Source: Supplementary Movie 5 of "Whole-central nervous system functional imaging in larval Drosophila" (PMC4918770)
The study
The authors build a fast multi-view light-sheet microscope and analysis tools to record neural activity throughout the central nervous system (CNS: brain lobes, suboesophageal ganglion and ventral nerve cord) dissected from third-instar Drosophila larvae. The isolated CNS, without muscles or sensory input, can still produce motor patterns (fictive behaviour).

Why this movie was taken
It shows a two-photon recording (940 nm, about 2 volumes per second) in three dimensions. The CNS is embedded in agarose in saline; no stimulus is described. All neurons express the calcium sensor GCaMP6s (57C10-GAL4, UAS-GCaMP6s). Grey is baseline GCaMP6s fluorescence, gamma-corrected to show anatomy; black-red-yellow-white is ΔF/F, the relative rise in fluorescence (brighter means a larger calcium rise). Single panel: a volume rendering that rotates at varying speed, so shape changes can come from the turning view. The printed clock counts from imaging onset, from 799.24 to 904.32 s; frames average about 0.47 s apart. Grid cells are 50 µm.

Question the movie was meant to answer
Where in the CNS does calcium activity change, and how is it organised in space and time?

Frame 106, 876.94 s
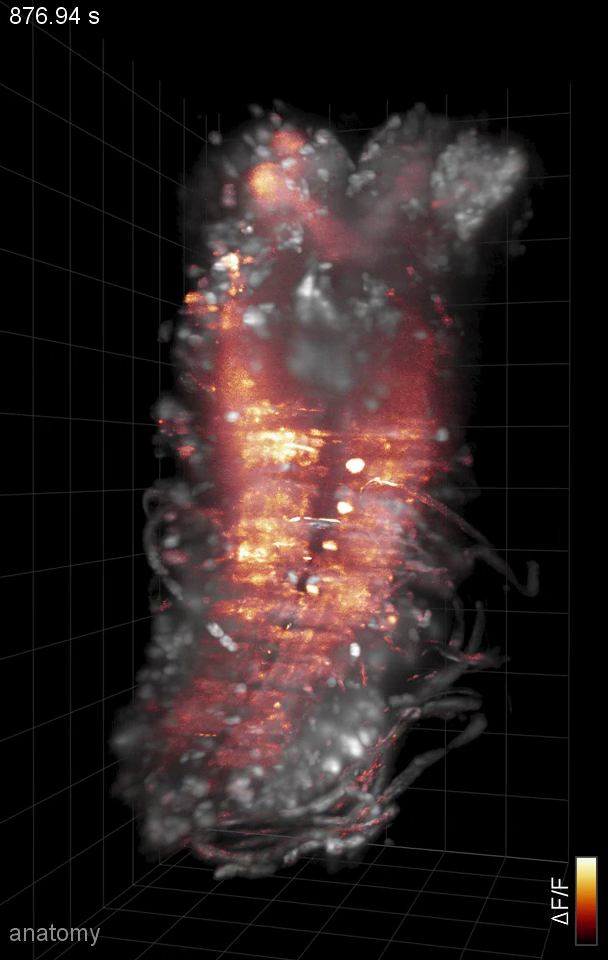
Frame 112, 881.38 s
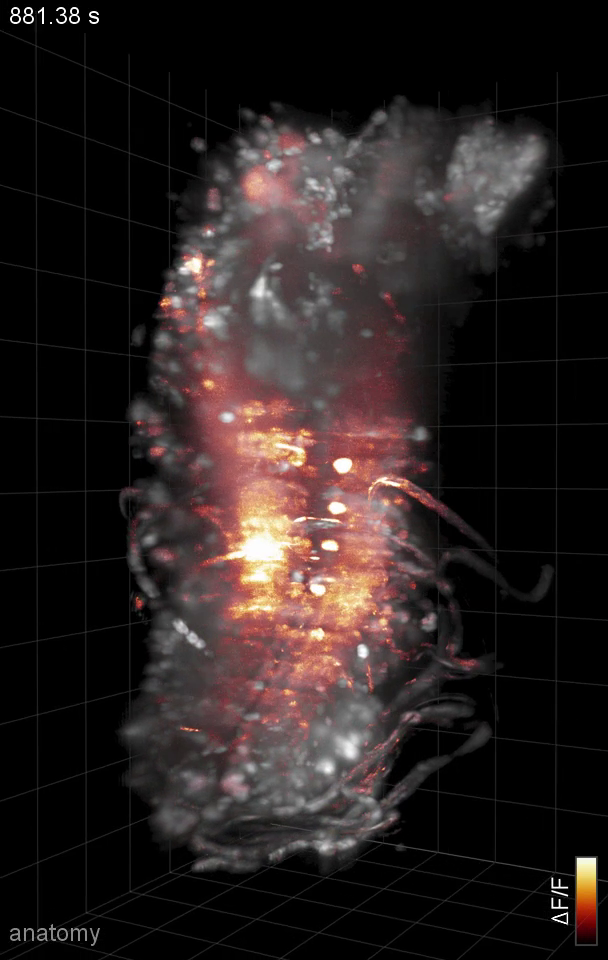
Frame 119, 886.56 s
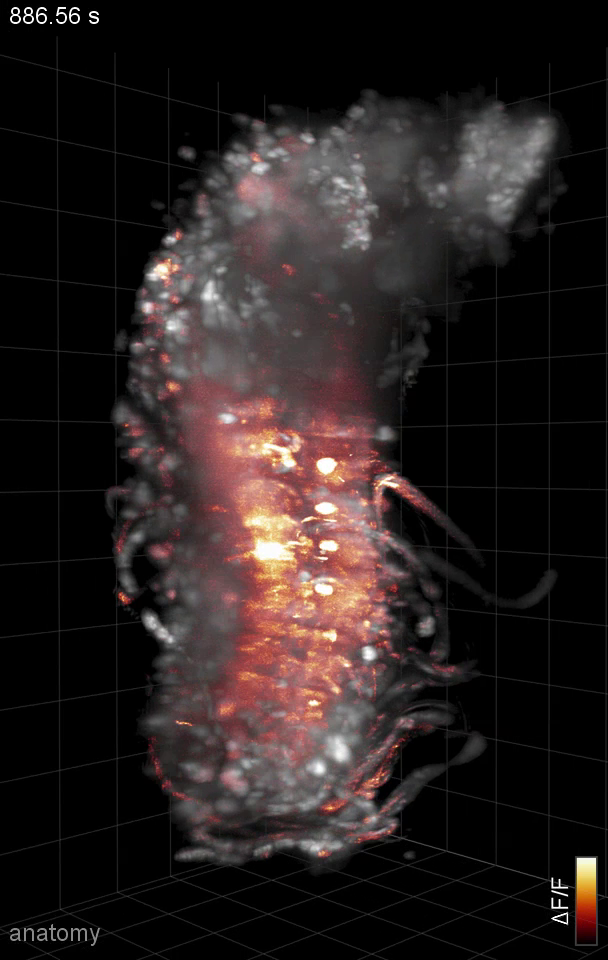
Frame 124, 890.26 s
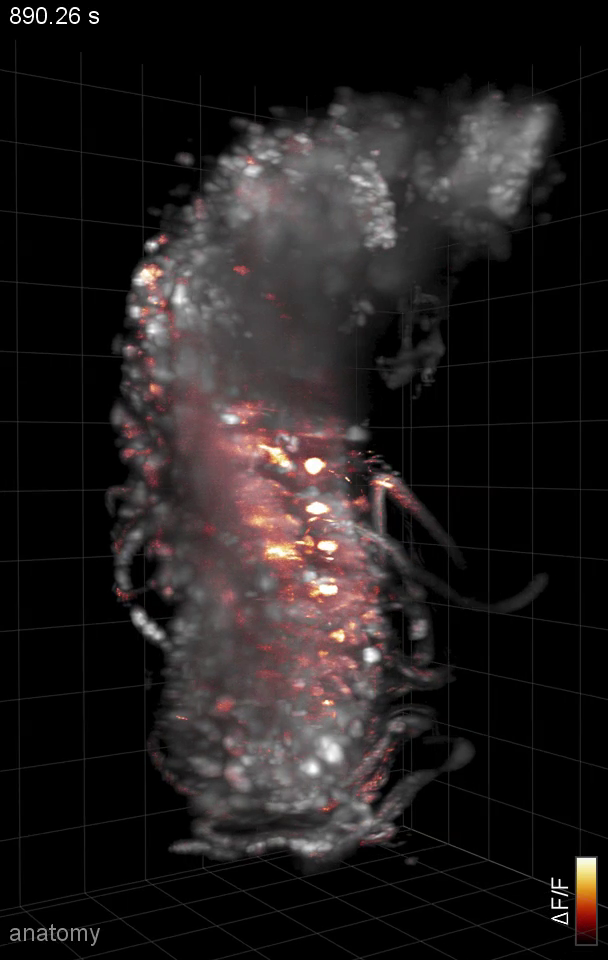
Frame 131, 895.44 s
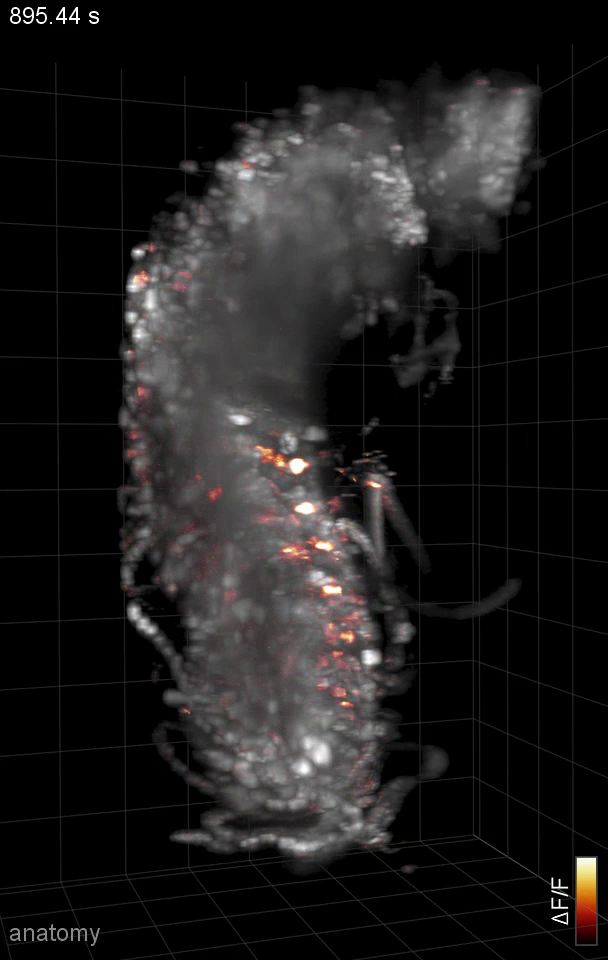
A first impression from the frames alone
Compact front structures flare while the backward wave is at the tail and front neuropil dims. Seen: at 882.9–883.6 s a short chain of compact spots near the front midline saturates while the surrounding front neuropil falls and the peak is in the posterior cord. A remnant lasts beside the foremost cell body to about 897 s. An early faint patch in the restart (859–865 s) is in a similar place. Inference: a few front neurons may receive a long-range signal tied to the wave reaching the tail, such as ascending feedback or inhibitory neurons that quiet the front. The direction opposite to the local neuropil makes simple spillover from the wave unlikely. This is one event, and the view is turning.

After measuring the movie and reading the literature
Front midline spots flare as front neuropil dims
In an isolated fly-larva nervous system, a few compact spots beside the front midline flared strongly in 14 of 18 bursts of tail activity, just when the tissue around them dimmed; the paper already plots this contrast at the level of regions.

What could not be tested comes first: which cells these are, what drives them, and whether they quiet the front. Movies without sparse labels or perturbation, sampled here every 0.5-1.5 s, cannot order causes.

The flare itself is real. In the rotating movie a chain of compact spots beside the front midline saturates at 882.9-883.6 s while adjacent front neuropil falls by 27% in display brightness. The turning view is not responsible: fixed projections and raw data of the same recording show the same spots at 883.5 s.

It recurs. Of 18 tail-activity peaks in Movie 3, 14 have a large flare, and active-side front neuropil dips in all 14. The other four, where the tail lit and the flare was small or moderate, argue against a plain 'wave has reached the tail' signal. So does the single tail-to-front event, in which the flare peaks with mid-cord, 1.5 s after the tail. That event is the first bout of Movie 5, though its caption calls both sequences backward.

A lock to the mid-cord wave fits better but is not perfect. Two of the three spots correlate more with mid-cord than tail; the one across the midline does not. Event 712 has a mid-cord rise as large as some flaring events but no large flare, and event 499 has a moderate flare with a weak mid-cord. Other-side neuropil also dips at 712 and 961 without a large flare, so the dip need not come from the flare.

Movie 1, apparently another specimen, shows a left medial patch rising at 12 of 12 backward tail peaks, but that patch was chosen for this. Its independent test is the forward bouts, where it follows mid-posterior cord (r 0.84-0.92). The right patch is weaker, 9 of 12, and in the main forward bout lateral neuropil is not in antiphase.

The paper covers most of this. Lateral ROIs 6-7 trough during backward waves, and small medial ROIs 8-10 peak during execution of both wave types. Supplementary Fig. 7, from this recording, plots a few bright rows inside the dark mid-wave band, without comment. I cannot link those rows to these spots, and averaged ROI 8-10 peaks are earlier than the flare. Figs 1, 2, 5-7 and Movies 2, 9, 10 were not opened.

Canon cells and A31c/A26f match poorly. What is left as new is small: compact spots seen event by event, mostly failing when the tail fires alone.

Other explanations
1. Ascending 'wave has reached the tail' signal (about 15%). For: 14 of 14 large flares lie within 1.5 s of a tail peak; the spot across the midline correlates as well with tail as with mid-cord. Against: 4 of 18 tail events lack a large flare; in the one tail-to-front event the flare follows the tail. A signal from mid-abdomen is untested.
2. Inhibitory neurons that quiet the front: cannot tell. For: dip in 14 of 14 flares. Against: in the dF/F panel the other-side front neuropil also dips at 712 (-12) and 961 (-17) without a large flare, so the dip does not always need the flare; order is unresolved at 0.5-1.5 s.
3. Canon-like late backward-only cells (about 5%). For: late activity, ascending axons. Against: ventrolateral somata and no forward activity.
4. Exposure by turning: rejected by fixed-view Movies 3 and 4.
5. Spillover, motion or dF/F artefact (about 5%). Against: compact, opposite in sign to adjacent neuropil, repeated, present in raw data. Small axial motion was not measured.
6. Saturated display inflates the size of the rise; it does not create it (raw panel).

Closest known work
Nearest: PMC4918770 (source, opened in part). Same recording and preparation. Same: medial front regions active in wave execution while lateral ones trough. Differs: regional averages from another specimen; boundary somata plotted without comment. Left as new: compact spots resolved event by event (14 of 18), and their small or absent flare at four tail events.
PMC8134441 (Canon, opened, passages): late intersegmental cells of backward waves; ventrolateral and backward-only.
PMC10409504 (A31c/A26f, opened, passages): synchronous GABAergic cells tied to the interwave phase of forward crawling; different phase.
PMC4637366 (isolated-CNS motor patterns, opened, passages): same wave types, motor-neuron signals; no such structures in the passages read.
PMC4559423, PMC6572865, PMC4829418: search abstracts only, not opened.

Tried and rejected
Turning-view exposure (rejected). One-off event (rejected, 14 large flares). dF/F-only artefact (rejected). Strict tail lock (weakened by 4 of 18 events and by one tail-to-front event). Strict mid-cord lock (also imperfect: events 712 and 499). Restriction to the foremost segment (against). The early patch at 859-865 s looks like general bout onset. The remnant to about 897 s looks by eye like a separate neurite or cell that is low at the flare peak. One script ran out of memory and was redone.

